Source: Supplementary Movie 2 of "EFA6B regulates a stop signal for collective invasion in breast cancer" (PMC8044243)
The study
The authors use CRISPR/Cas9 to knock out PSD4, the gene encoding EFA6B (an exchange factor that activates the small G protein ARF6), in normal human mammary epithelial cells (MCF10A), and test how the cells behave in a 3D collagen I gel.

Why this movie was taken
It follows living aggregates over days, as a low-magnification (4X), wider view of two EFA6B KO2 (homozygous knock-out clone) recordings also shown at 20X in Movie 1. Both panels are KO2; there is no wild-type panel here. Aggregates were preformed for 48 h, embedded in fibrillar collagen I, and filmed from 24-48 h later. Imaging is phase contrast, with no fluorescent marker. Each panel has its own printed clock: left 0 to 68 h (the description says 64 h), right 0 to 120 h. Images were taken every 2-4 h; the exact interval for each panel is not stated. Many file frames are repeats. Scale bar 100 µm (printed in the right panel).

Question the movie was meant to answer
How do the shape of the aggregates and the positions of their cells change in collagen over time, if at all?

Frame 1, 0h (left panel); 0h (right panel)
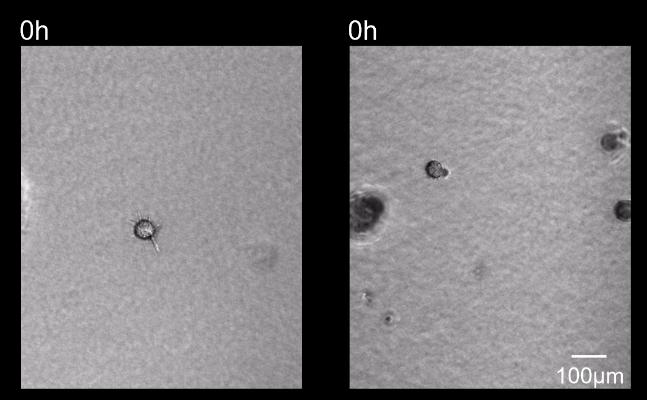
Each body is a small cluster of human mammary epithelial cells, held together by cadherin junctions and gripping the surrounding collagen I fibres through integrins. Normal MCF10A cells in 3D tend to form compact, rounded, polarised structures, in which strong cell-cell adhesion and restrained contractility and protease activity keep cells from leaving. EFA6B loads ARF6 with GTP at the plasma membrane, and ARF6 governs membrane recycling and cortical actin, so it can affect both junctions and adhesion to matrix. These cells lack EFA6B on both alleles, and the movie asks whether the clusters keep their shape or send cells into the gel. With no wild-type panel, it cannot by itself assign any behaviour to the loss.

At clock zero the cells have already had 24-48 h in collagen, and both focal aggregates are still compact, roughly 50-60 µm across. The left one is already engaging the matrix: fine spikes radiate from its surface and one longer process, about 50 µm, reaches into the gel, probably an early invasive protrusion or an elongating leader cell. The right one is largely rounded, with one small lobe, perhaps a budding or loosely attached cell, and no long process. Other clusters lie nearby in the right gel, mostly out of focus at other depths.

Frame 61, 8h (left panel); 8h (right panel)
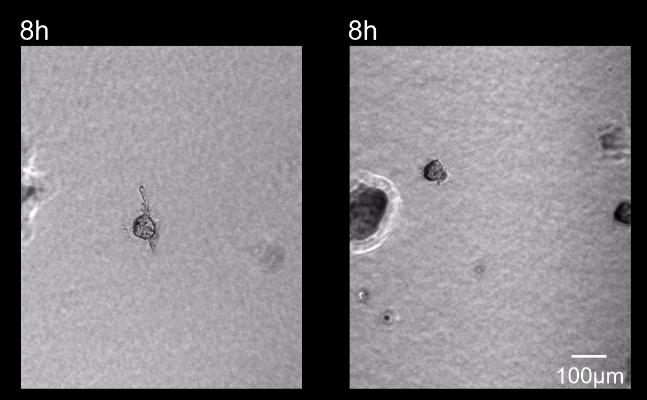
The left aggregate is probing the collagen with short-lived protrusions rather than committing to one path. By 4 h the process present at the start is withdrawn and another, about 40 µm, has formed on the opposite side. By 8 h a process has re-formed near the original site; in the newest image, which belongs to 12 h because the clock changes one frame late, that one is short and ragged while the opposite one reaches about 85 µm. Net growth of about 7 µm/h fits actin-driven extension anchored to fibres by integrins, with failed adhesions letting a process retract. A cell could be moving into the long process, but this view cannot resolve that. The main body stays rounded and in place.

In the right aggregate, the small lobe first stands off as a nearly separate round body at 2-4 h, then is drawn back against the cluster by 6 h, remaining a shoulder at 12 h. This weakens the idea of an escaping cell: adhesion, probably cadherin-based, seems able to recapture it, although turning of the cluster could also bring the lobe behind it. Fine spikes now show on its surface, but no long process does.

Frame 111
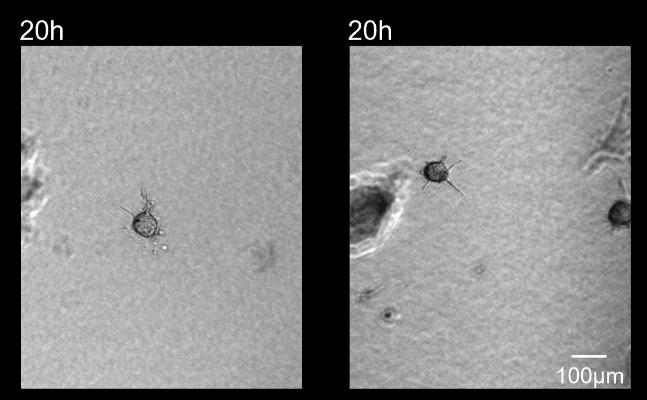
The right aggregate has switched from a compact body with fine spikes to active probing of the collagen. Its side lobe bulges out once more at about 14 h, then is absorbed into a rounder outline, supporting recapture by cell-cell adhesion. One thin process then extends from about 16 h to roughly 85 µm at 20 h. About 2 h later it has shortened, and several others radiate in different directions, the longest about 60 µm. They are probably actin-rich extensions gripping fibres through integrins; in other MCF10A acini, short actin microspikes are precursors of longer protrusions (PMC8394122). No invasion path is yet fixed.

Neighbouring bodies also change: the large cluster sends an outgrowth toward the focal aggregate, and a body near the far edge elongates. Protrusion is therefore not peculiar to one cluster, though attraction between the two is only a guess.

In the left aggregate, the long process breaks into a shorter, beaded strand, while bright round fragments replace the opposite one. This suggests failed retraction shedding membrane, or death of a protruding cell; phase contrast cannot tell which. The body persists and extends a new thin process, so it is still exploring.

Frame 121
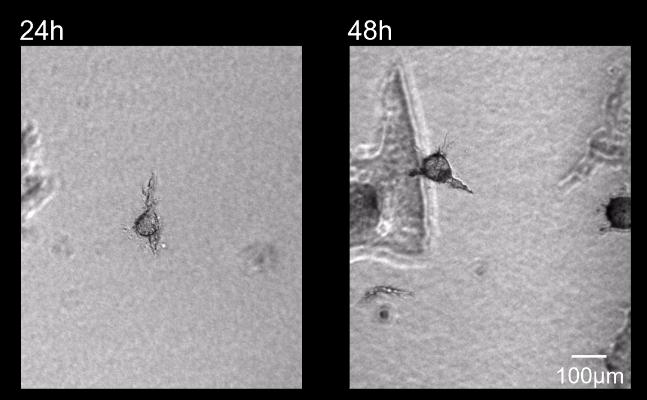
Both aggregates are turning from many-directional probing to a few sturdier outgrowths. Over an unfilmed gap of about a day, from 22 to 48 h, the right aggregate loses most of its thin spokes, and its longest one gives way to a tapered, broad-based process about 80 µm long. That thickness suggests a cell body has moved into a track first opened by a protrusion, probably through integrin traction and fibre alignment, though nuclei cannot be seen. A stubby knob stands off the opposite side; at 20X it appears as a rounded, out-of-focus body, perhaps a budding cell at another depth rather than a process. Fine spikes persist on one side, and the main body stays cohesive.

The left aggregate, over only 4 h, rebuilds processes on both sides, along roughly the axis used before. The shed fragments were therefore not the end of invasion there; remodelled collagen may guide regrowth.

The large neighbour has spread into a broad sheet with taut, straight edges, as if crawling on a surface at another depth. Its earlier outgrowth was probably the start of this spreading, so its overlap with the focal aggregate need not mean contact. Another nearby body has elongated into a spindle.

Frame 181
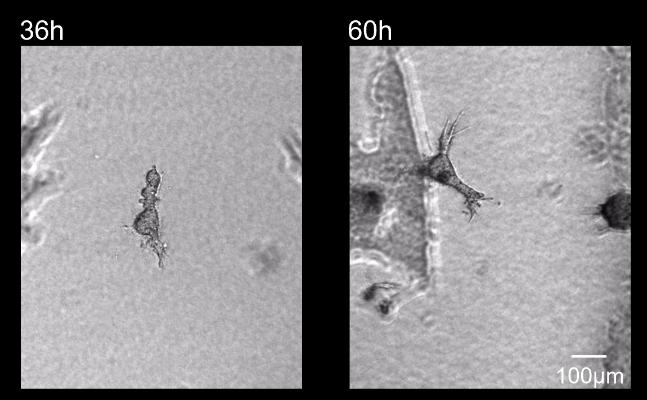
Both aggregates are moving from protrusion toward multicellular strand invasion, with cell bodies apparently following the paths their processes opened. In the left one, the ragged process pulls back slightly at first, then refills by 32 h and by 36 h is a chain of rounded lobes about 120 µm long. The lobes, some 30-40 µm across, are large enough to hold whole cells, so cells have probably moved or divided into the strand while staying joined. The opposite process regrows too.

The right aggregate drives its main process outward and forks it by 54 h. At 58 h the tip breaks into beads, some detached, but the stalk holds and within 2 h carries a tuft of fresh spikes. Losing a tip, probably by failed adhesion or local blebbing, thus does not stop the strand. The body is drawn into a cone, consistent with cells or tension shifting into the strand, and a second outgrowth builds elsewhere, about 140 µm long including its spikes.

The neighbouring sheet advances until it overlaps the spindle-shaped body; contact is uncertain.

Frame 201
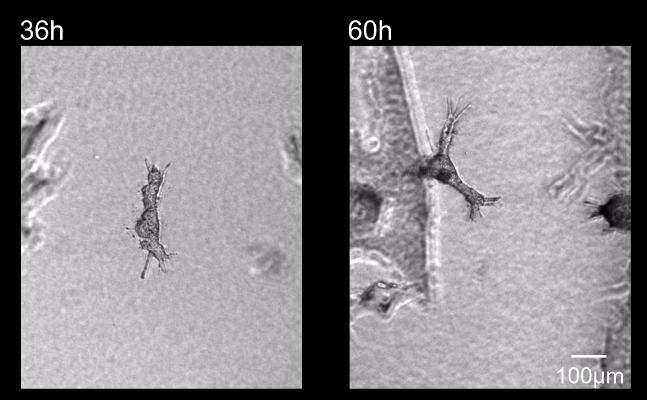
Both strands are being consolidated: cell bodies or cytoplasm seem to be filling processes opened earlier, while new spikes probe ahead. The printed clocks change one frame after the images, so this step is 4 h, to 40 h on the left and 64 h on the right.

In the left aggregate, the beaded chain of lobes fuses in outline into a thicker, more continuous strand, as expected if cells spread against one another while staying joined. Its tip grows two short spikes, and the opposite end sends out a new straight process about 70 µm long beside its older ragged one, so both ends remain active.

In the right aggregate, the tuft of separate spikes becomes a thick stalk topped by finer spikes, probably as cell material follows the leading protrusions. The main strand's tip is still beaded halfway through, then re-forms into clean prongs without clearly advancing, supporting recovery after local tip failure. The neighbouring sheet also creeps forward at its corner, and out-of-focus cells on the far side appear newly elongated.

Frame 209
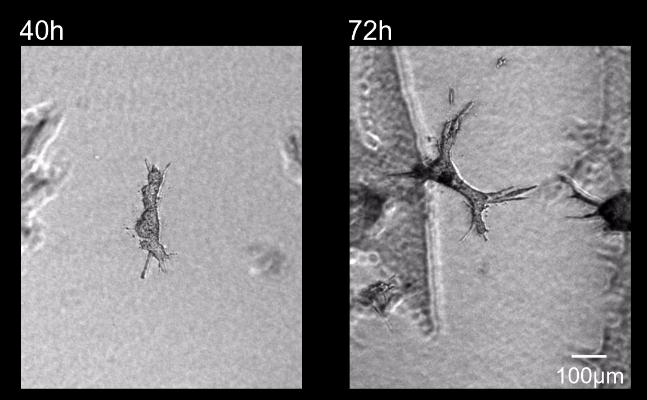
The right aggregate has entered a fast phase of branched strand invasion, extending some arms while pruning others. Over about 8 h the main strand's fork opens into two arms: one lengthens by about 90-100 µm, roughly 12 µm/h, and the other thickens and advances with a new side spike. The stalks stay continuous with the body, consistent with cells following while still joined. On the second outgrowth, the tuft shrinks to a tapered prong. A rod-shaped fragment lies near its former tips, probably a shed protrusion, though a small escaped cell is possible, and a ragged clump has appeared about 140 µm beyond the prong; whether it broke off or drifted into focus is unknown. A sharp new process also leaves the body's opposite side.

The far-side cluster grows its short spikes into sturdy arms, one toward the lengthening prong, with a gap of about 70 µm. Collagen aligned by traction could guide both, but that is a guess. The sheet spreads farther, while the spindle-shaped neighbour contracts into a spiky clump.

The left aggregate shows no new image here, so its behaviour cannot be judged over this step.

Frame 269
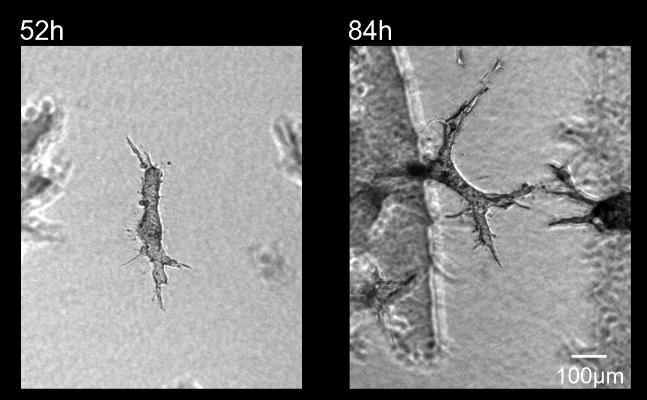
Both aggregates are extending as joined strands, and the right one now seems to be shedding single cells too. The rod-shaped fragment beyond its upper outgrowth moves roughly 115 µm farther away and changes shape, so I would now call it probably an escaped cell rather than a shed protrusion. The ragged clump farther out becomes a spindle with a trailing tail, probably a second separate cell. That outgrowth thickens and advances, and at 80 h a thin thread runs from it to the spindle, so not all of the apparent lengthening is new growth and that cell may be reconnecting.

The arm facing the far-side cluster comes nearly tip to tip with that cluster's process early on, then a small gap reopens. By 84 h they are close again, but no stable junction is shown. The other arm frays at its tip, then regrows a longer spike and side branch, a further recovery after tip failure.

In the left aggregate, the lobes flatten into a more even cord, probably as cells spread and rearrange along it. One lower process shortens while another fills with cell material, and both ends reach farther, lengthening the structure by nearly half, from about 365 to 540 µm.

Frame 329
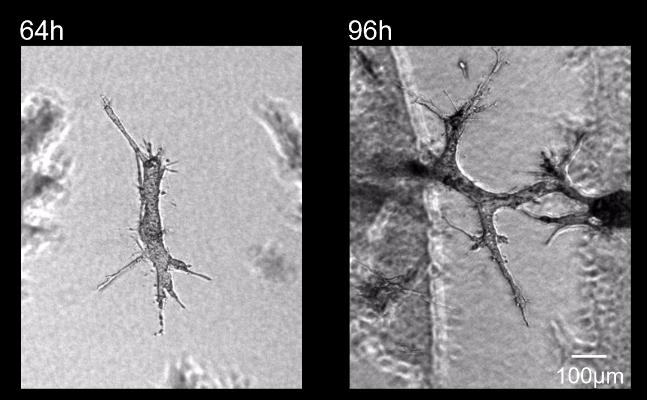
The right aggregate and the far-side cluster appear to have joined, so invasion is now building a multicellular network. Their facing processes meet tip to tip by 88 h, and by 96 h a broad, continuous bridge replaces the gap. A thinner second link also reaches the cluster's lower process, enclosing a small patch of gel. Contact that persists and thickens suggests cadherin-based adhesion with cells moving into the bridge, though phase contrast cannot show junctions. In MCF10A acini treated with a tumour promoter, bridges likewise begin as actin protrusions, later contain nuclei and keep E-cadherin (PMC3944432). Smooth concave edges between arms suggest contractile tension.

The free arm advances roughly 180 µm in about 12 h, still joined to the body, its tip blunting and then sprouting new spikes. The other outgrowth gathers material at its branch point, fans out fine processes and extends along the line to the spindle-shaped body, so that cell seems to have rejoined the strand. The other probable escaped cell rounds up and barely moves, so its escape has stalled.

In the left aggregate, one end's spike lengthens rapidly by 60 h, then thickens, probably as cell material enters it. The opposite end splays into several processes; its longest thins and then beads, a likely local tip failure while the cord stays intact.

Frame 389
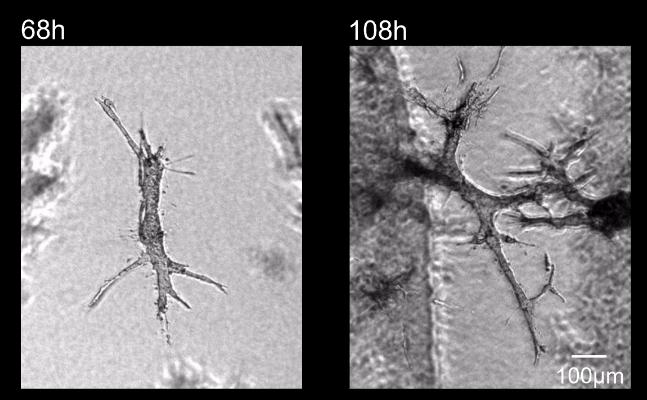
The right network is branching and consolidating while it keeps pruning failed processes. Its bridge to the far-side cluster persists through the 12 h, strengthening the case for stable cell-cell adhesion. That cluster sends sturdy new prongs toward the focal aggregate, and a short rung ties its lower process to the bridge. The free arm advances about 110 µm, slower than before. Near its former tip a thin side spike emerges, thickens and forks, its far end beaded or broken. Higher on the stalk one long side process disappears by about 104 h, while another on the opposite side grows to about 100 µm and is then pinched off. Fine parallel lines strengthen in the gel beside that stalk while gel farther away stays unchanged. This is probably collagen pulled taut by actomyosin traction, but fainter lines also fringe the spread sheet away from the stalk, so the sheet may do some of the pulling, and blurred protrusions are possible.

The upper outgrowth's longest process frays and its distal piece separates, leaving a dense fan of spikes. The probable escaped cell elongates again, so it is still active though barely displaced.

In one 4 h step the left aggregate lengthens its two main lower side arms by roughly 55-60 µm each and thickens them, and its beaded process partly recovers. It then freezes at 68 h because its recording has ended, not because invasion has stopped.

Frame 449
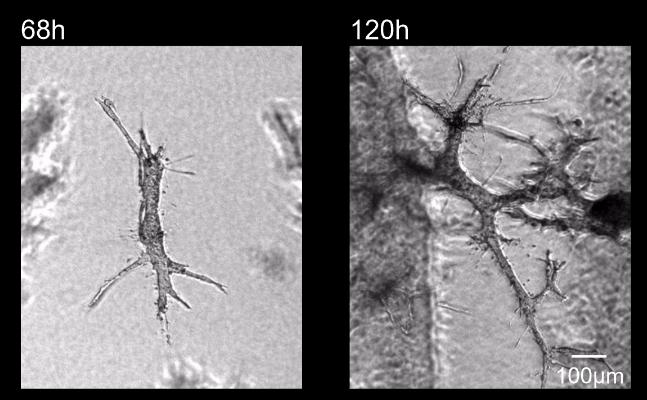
The right network is closing into further loops as it invades: the upper outgrowth sends a short, dark process from its branch point toward the far-side cluster's upper prong, and by 120 h the two meet, enclosing a large patch of collagen. This is probably another cadherin-based junction, but it is recent, and overlap at different depths is possible. The original bridge holds, and the cluster's lower process now reaches the stalk at its fork. A faint curved line, clearest from 116 h, runs between the probable escaped cell and the upper outgrowth, so that cell too may be reconnecting. The spike fan is pruned to fewer, longer processes, one growing to roughly 200 µm.

The free arm's tip splits: one branch leaves the field, so its advance is unmeasured, while another grows sideways about 160 µm. The forked side branch sheds a bent fragment, later gone from view, then regrows several spikes. The pinched-off side process beside the stalk breaks into debris.

The left recording stays frozen. Over five days the right KO2 aggregate changed from a compact body to a branched, largely cohesive network, with at most rare and apparently transient single-cell separation. In the study's companion 20X movie, wild-type and control-guide aggregates also send out long thin processes but keep a compact body for 64 h, which supports a link to EFA6B that this movie alone cannot give.

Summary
EFA6B-knockout mammary cells invade collagen here mainly as joined strands: protrusions probe the gel, some fail, and cell material fills those that hold. Integrin traction on fibres and cadherin adhesion between cells probably drive this, but neither is labelled. At 0 h both focal aggregates are compact, about 50-60 µm across. Over the first 8-22 h they extend and withdraw thin processes. By 24 h (left) and 48 h (right, after an unfilmed gap from 22 h) sturdier outgrowths persist, and by 36 h and 60 h multicellular strands have probably formed. The left aggregate becomes a thick cord with side arms, about 720-750 µm from tip to tip at 64-68 h. The right one forks, apparently bridges to a neighbouring cluster by 96 h, and by 120 h is a branched network about 1 mm across, with further apparent links enclosing loops. Single-cell separation is rare and seems transient: two small bodies lie beyond one outgrowth from 72 h; a strand reaches one by 96 h, and a faint line may link the other by 116-120 h. Cell growth or division may add to the lengthening but is not resolved.

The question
Aggregate shape clearly changes: rounded at 0 h, polarised with outgrowths at 24 h and 48 h, strand-forming at 36 h and 60 h, and extensively branched at 64 h and 96 h. Cell positions are answered only partly. Material thickens the strands and the body is drawn out, so cells have probably moved outward while staying joined, but nuclei and cell borders cannot be tracked at 4X, and division could contribute. Both panels show the same KO2 clone, so this movie alone shows that these cells invade collectively, not that losing EFA6B causes it. The companion 20X movie supplies part of the comparison: wild-type and control-guide aggregates also enlarge and send out thin processes, yet keep a compact body for 64 h, while a second knock-out clone sends out strands. Strand invasion, rather than protrusion itself, is thus what separates the genotypes there; neither movie shows a rescue. The left clock freezes at 68 h, when its recording ends.

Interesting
1. Strand tips repeatedly bead, break or shed pieces, then regrow from an intact stalk (right, 58-60 h and after). The stalk may keep a reusable collagen track; in human mammary organoids, branch tension plastically reorganises the surrounding collagen (PMC8115695). I am confident of the regrowth, less of its cause. Membrane and death reporters with collagen reflection imaging, plus laser cutting of tips, would test this.

2. Separate aggregates appear to join tip to tip (right, 88-96 h) and later close a larger loop (120 h). Tension-aligned collagen might guide them: parallel lines strengthen in the gel from about 80 h, though these lie between strand and sheet rather than between the joining tips. The first link is probable, the last tentative. Confocal E-cadherin imaging would test contact; spacing aggregate pairs and inhibiting myosin or collagen crosslinking would test guidance.

3. A neighbouring cluster spreads as a straight-edged sheet while the focal aggregate forms strands. Local geometry may set the mode of migration, if the sheet lies on an interface such as the chamber floor. The contrast is clear, but the depth is a guess. Z-stacks and clusters placed at set depths would test it.

